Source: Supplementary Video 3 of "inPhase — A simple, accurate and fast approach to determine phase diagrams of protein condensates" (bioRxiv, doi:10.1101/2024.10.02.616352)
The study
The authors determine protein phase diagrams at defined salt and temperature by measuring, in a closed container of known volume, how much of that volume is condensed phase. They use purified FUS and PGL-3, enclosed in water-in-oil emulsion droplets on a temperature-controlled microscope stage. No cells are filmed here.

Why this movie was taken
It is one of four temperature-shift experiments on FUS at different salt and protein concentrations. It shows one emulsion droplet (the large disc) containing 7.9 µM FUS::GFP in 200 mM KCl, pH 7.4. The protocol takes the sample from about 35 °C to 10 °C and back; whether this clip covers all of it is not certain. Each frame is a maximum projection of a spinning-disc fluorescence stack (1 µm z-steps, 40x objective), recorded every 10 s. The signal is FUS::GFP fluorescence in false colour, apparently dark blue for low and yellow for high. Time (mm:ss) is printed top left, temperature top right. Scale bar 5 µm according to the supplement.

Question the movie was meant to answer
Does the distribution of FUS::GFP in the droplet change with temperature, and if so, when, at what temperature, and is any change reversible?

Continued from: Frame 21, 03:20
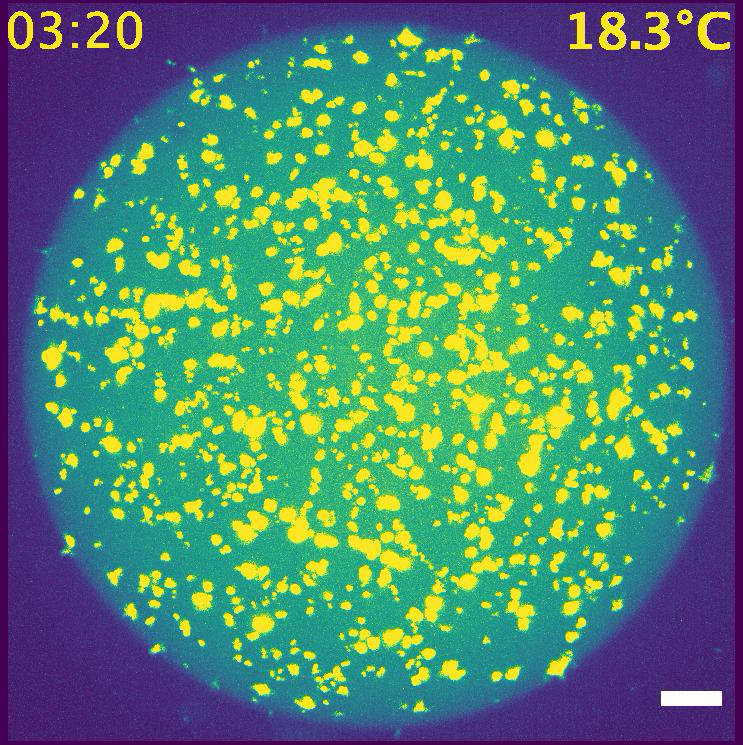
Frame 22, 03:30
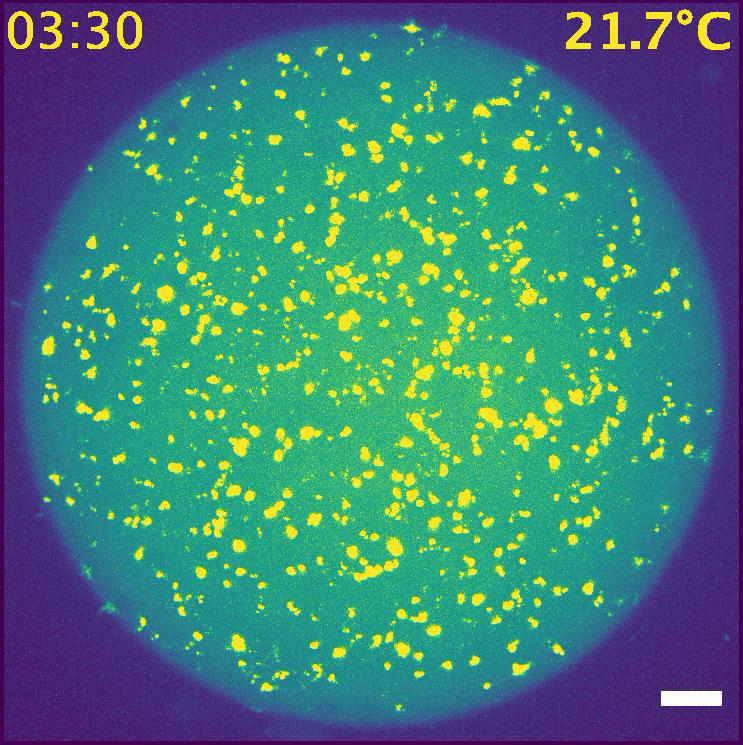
FUS::GFP is now leaving the condensates fast enough for some to disappear altogether. As warming speeds up to 3.4 °C in these 10 s, reaching 21.7 °C, condensates become clearly fewer as well as smaller. Most survivors are about 0.4 to 0.8 µm across, and faint, unsaturated specks lie among them, probably condensates in their last stage of dissolution. Small condensates should vanish first, because they hold little protein and have much surface for their volume. The solution between them has stopped brightening and holds almost steady. Warming alone should have dimmed GFP by about 5%, judging by its change over the same temperatures on cooling, so the dissolved pool is probably still being refilled, but little condensed protein is left to give.

Several hundred condensates remain, against only about ten faint ones at 21.8 °C on cooling. Either the true boundary is warmer than this and nucleation came late on the way down, or some survivors are dissolving more slowly than simple diffusion would allow. The dissolved signal is already close to its level at this temperature on cooling, so the survivors hold only a small share of the FUS.

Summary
FUS::GFP demixes when cooling strengthens its weak attractions, probably by lowering its saturation concentration below 7.9 µM. The closed droplet makes condensates draw on its dissolved pool. At 34.9 °C (00:00) and down to 28.4 °C (01:00), FUS stayed in one visible phase. Candidate condensates appeared at 25.4 to 21.8 °C (01:10 to 01:20), and about twenty were clear at 18.2 °C (01:30). By 13.3 °C (01:50) hundreds crowded the droplet and the solution between them had dimmed, so nucleation and growth were consuming dissolved FUS. Nucleation then waned while the solution dimmed further, and near 9.8 °C (02:20 to 02:40) the two phases looked close to balance, with condensates mobile and mostly 1 to 1.5 µm across. Warming began at 02:40. FUS began returning to solution by 11.4 °C (02:50) and plainly so by 15.5 °C (03:10): the condensates shrank, then became fewer, while the solution brightened. Several hundred remained at 21.7 °C (03:30), some tens at 30.9 °C (04:00), and about ten faint specks at 35.0 °C (04:30). By the end (05:30) the droplet was again almost uniform, with a few faint specks.

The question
The distribution of FUS::GFP does change with temperature, and the change is almost completely reversible. Frames from 01:00 to 01:50 show one phase becoming two: convincing condensates at 18.2 °C, fainter candidates a few degrees warmer, and depleted solution by 13.3 °C. Frames from 02:50 to 04:30 show the reverse, with condensates lost as the dissolved pool refills. At 35 °C the dissolved signal returns to within about 3% of its starting level, a gap that slight bleaching could explain. The dissolved signal agrees closely on cooling and warming near 11.5 °C, but not at 15.5 °C, where cooling had not yet depleted it. Neither branch alone gives the equilibrium boundary, but the dissolved signal on warming nears its one-phase level at about 22 to 25 °C. Saturated display prevents measurement of condensed volume here.

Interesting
First, FUS shows hysteresis: near 21.7 °C there were about ten faint condensates on cooling but several hundred on warming. The sample trailing the sensor is unlikely, because GFP brightness above the boundary follows the displayed temperature without measurable delay in both directions. Delayed nucleation probably explains the undepleted solution at 15.5 °C on cooling; slow dissolution is needed for specks that persist above 28 °C, where cooling showed almost none. Slower ramps and long holds would separate these.

Second, condensates were mobile yet barely coarsened from 02:10 to 02:50. By a rough estimate, if about a thousand were present and every diffusive encounter fused, their number should have fallen about threefold over 50 s. Surface charge or slow fusion might resist merging; in other work, the FUS low-complexity domain condensed in the cold forms trapped condensates whose coalescence arrests within about 15 min at 4 °C (PMC8811844). My confidence is low, since projection hides counts; fast 3D tracking, zeta-potential measurements and optical-tweezer fusion would test it.

Third, a few condensates outlasted the rest, with faint specks still present at 35 °C where none were detected before cooling. Initial size could explain stragglers during the ramp, but hardly specks that last a minute at 35 °C, so some FUS may have aged into slower-dissolving material. The companion droplets at 100 and 150 mM KCl support this: well over a hundred specks remained at 35 °C to the end, against ten or fewer beforehand, whereas almost none did at 300 mM. My confidence in ageing is moderate, since protein concentration also differs and stray particles could contribute; varying the cold hold, with FRAP on the specks, would test it.

